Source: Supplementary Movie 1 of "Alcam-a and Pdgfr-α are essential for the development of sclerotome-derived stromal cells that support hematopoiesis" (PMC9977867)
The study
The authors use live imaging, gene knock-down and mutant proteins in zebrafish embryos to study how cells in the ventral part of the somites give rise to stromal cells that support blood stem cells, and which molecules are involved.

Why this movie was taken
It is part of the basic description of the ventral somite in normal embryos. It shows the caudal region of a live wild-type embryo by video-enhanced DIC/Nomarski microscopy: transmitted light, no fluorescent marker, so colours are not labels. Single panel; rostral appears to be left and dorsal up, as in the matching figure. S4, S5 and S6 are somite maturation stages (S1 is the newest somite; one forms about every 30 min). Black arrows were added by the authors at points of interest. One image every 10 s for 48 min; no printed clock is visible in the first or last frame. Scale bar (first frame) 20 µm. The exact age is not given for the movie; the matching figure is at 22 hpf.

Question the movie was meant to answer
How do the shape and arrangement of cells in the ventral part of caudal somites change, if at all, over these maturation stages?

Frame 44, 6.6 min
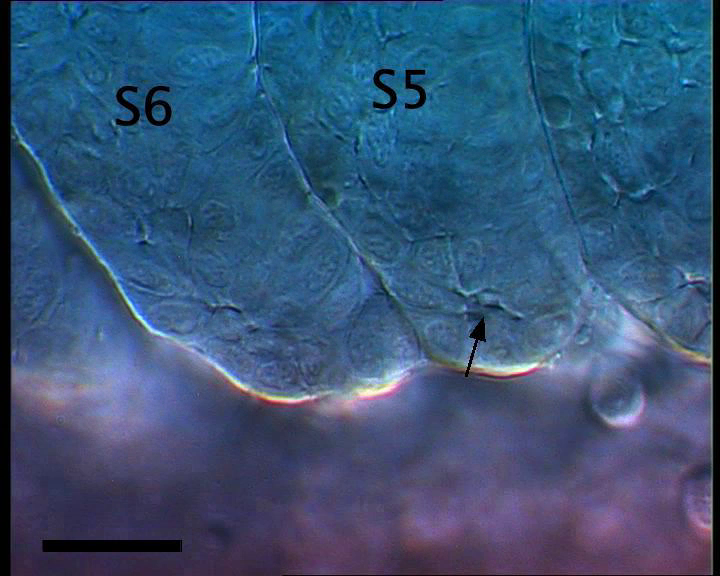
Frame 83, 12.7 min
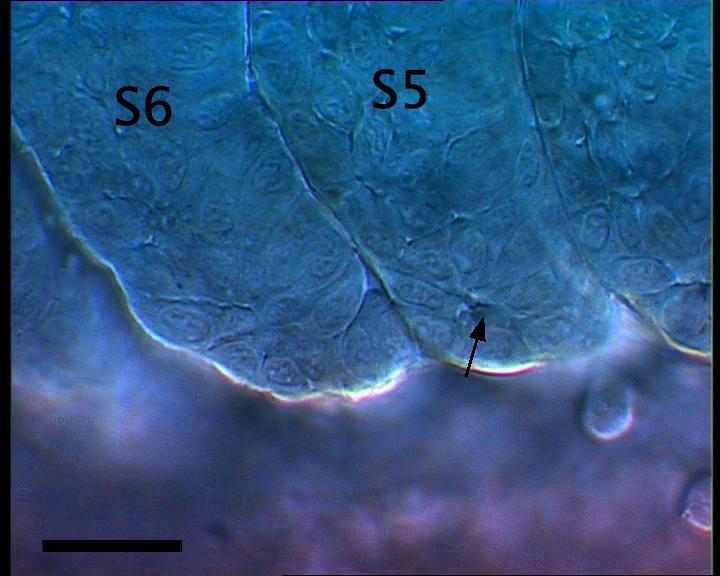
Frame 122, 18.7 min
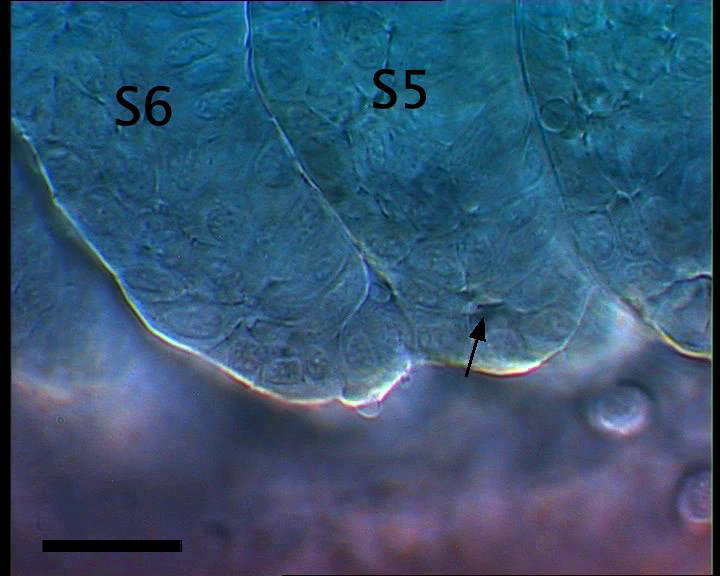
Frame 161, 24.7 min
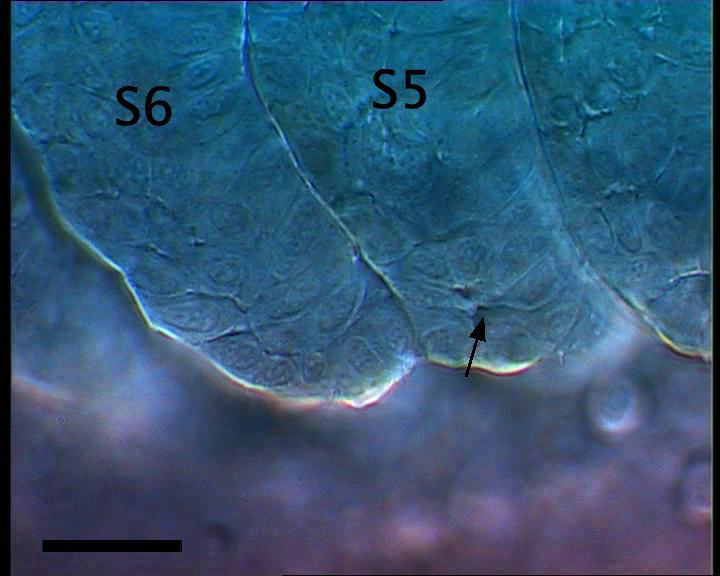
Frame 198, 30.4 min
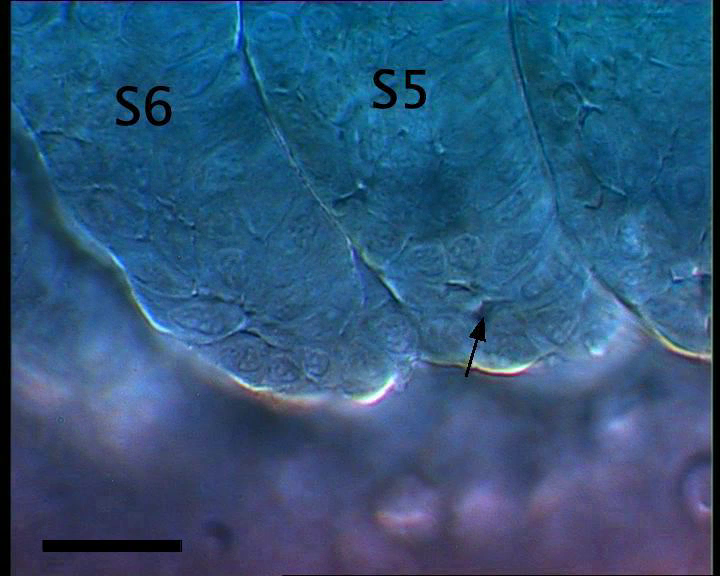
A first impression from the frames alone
Blebs recur at one corner of each somite while the border beneath the lumen-centred cells stays mostly smooth. Seen: round protrusions about 3–5 µm across swell and vanish within about a minute, almost always at the caudal-ventral corner (S6 near 4.2, 10.6–11.0, 18.7, 26.4, 29.5 and 41.4 min; S5 near 7.7, 19.8, 30.0, 35.2 and 41.4 min). The rostral S6 border, under the large elongated cell and the row of round nuclei, shows no comparable bleb. Known: blebs form where membrane detaches from cortex under pressure, and matrix or adhesion limits them. Inference: each somite has a caudal-ventral spot of weak basal matrix or high contractility that could later become an exit route for stromal progenitors. The background does not mention blebbing or a rostro-caudal bias.

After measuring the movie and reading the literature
Blebs recur at one corner of two somites
In one live zebrafish tail, small round bubbles of cell membrane repeatedly swell and collapse within about a minute at the tail-side lower corner of two neighbouring somites, while most of the remaining lower border stays quiet; which cell makes them, why, and whether stromal cells later leave there were not tested.

Three tests that the first reader's explanation needs could not be run: who owns the blebs, what the matrix and myosin are doing, and whether cells later leave from the same spot. What follows is therefore a confirmed observation with an open cause, in two somites of one embryo.

The ventral somite of a zebrafish tail gives rise to stromal progenitors that leave after an epithelial-mesenchymal transition. Movie 1 was published to show cells forming rosettes around a lumen. Along the edge of these somites, smooth spheres 3-5 um across rise and crumple back over a few 10-s frames. They are visible at 11 of the 11 times the first reader listed.

I registered frames 12-231 and measured transient signal just outside the border. Of 21 strict events, 11 fell at the S6 caudal-ventral corner, 9 at the S5 caudal end and 1 on the S6 rostral side. The remaining 30 um of free S6 border and the rostral and middle part of S5 had none. S6 events lasted a median 37 s. The detector misses some blebs, and some S5 detections may be haze. The segments were drawn after seeing the data.

Focus does not explain the bias: the S6 rostral border was quiet while still sharp, and mid S5, the sharpest stretch, was quietest. But the rule is not strict. Near frames 264-281 S6 activity spreads 8-10 um from the cleft and then fades, in a stretch with refocusing. A sphere of unknown owner appears beside rostral S6 at frames 21-24.

A blebbing somite cell at a free edge is my best guess, at under even odds. A separate cell in the cleft or weak matrix also fit. Known biology leans both ways: neural crest cells bleb before delaminating and trunk sclerotome cells leave from the posterior end of the somite, but the paper cites the posterior part of each cluster as giving some muscle. No cell leaves during the movie. In Movie 2 and Fig. 1E, strands leave from several positions, so a single caudal-ventral exit is unlikely.

The text, Fig. 1 and supplements searched mention no blebs; Figs 2-7 were not viewed. Searches found blebs in other zebrafish cells, not in sclerotome. This is a known behaviour in a new place, seen twice.

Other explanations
1. Blebs belong to a separate cell in the cleft (endothelial, neural crest, early sclerotome or dying): 25%. For: haze beside the S5 corner; some S5 spheres lie outside the sharp S5 edge; an isolated sphere outside S6. Against: S6 blebs arise on the somite edge; no progressive fragmentation was noticed over 40 min.
2. Locally weak or broken basal matrix at the cleft (first reader): 15%. For: fixed place; the authors say exit requires breaking the basal lamina. Against: no direct evidence; no matrix marker; blebs do not separate weak matrix from high tension.
3. Imaging or mounting stress: 12%. For: only one embryo, activity fades with time. Against: would not by itself choose the same corner in two somites.
4. Focus sampling alone: 3%. Against: the sharpest border, mid S5, had 0 events.
Separate claim, that the corner is the later exit route: about 10%. It was not tested in the same somites. In Movie 2 at about frame 141 roughly five strands are visible by eye, some from mid-border or beside a cleft, and Fig. 1E strands also leave from several positions. These count against a single caudal-ventral route.

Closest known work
Nearest opened: PMC8296657 (review, keyword passages): zebrafish neural crest cells round up and bleb at the basal neuroepithelium before delaminating. Same: basal blebbing around EMT in live zebrafish. Differs: neural crest; no somite and no corner bias in the passages read.
PMC6235400 (opened, keyword passages): trunk ventral sclerotome cells exit from the posterior end of the somite toward the notochord. Same: posterior bias. Differs: dorsal/medial route in the trunk; no passage on blebs.
PMC12425304 (opened, keyword passages): pdgfra in sclerotome migration; no passage on blebs.
PMC6391022, PMC2994655, PMC7588466, PMC10110502 (not opened, abstracts only): blebs in zebrafish germ cells or gastrulation progenitors.
PMC9977867 (source, opened).
Left as new: blebs at the caudal-ventral corner of two caudal somites in one embryo. The search covered only openly licensed titles and abstracts.

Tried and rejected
Frame-19 peak at 47 um: arrow removal, excluded. Late peak at 62 um: position and end frame match the S5 arrow, excluded. Focus as the sole cause: rejected with frames 21-165 and mid S5. Single exit-route idea: not supported by Movie 2 or Fig. 1E, though not tested in the same somites. Movie 6 starts at 38 hpf, too late for the onset of emigration. The first script ran out of memory and was redone. Frames 232-263 not quantified.

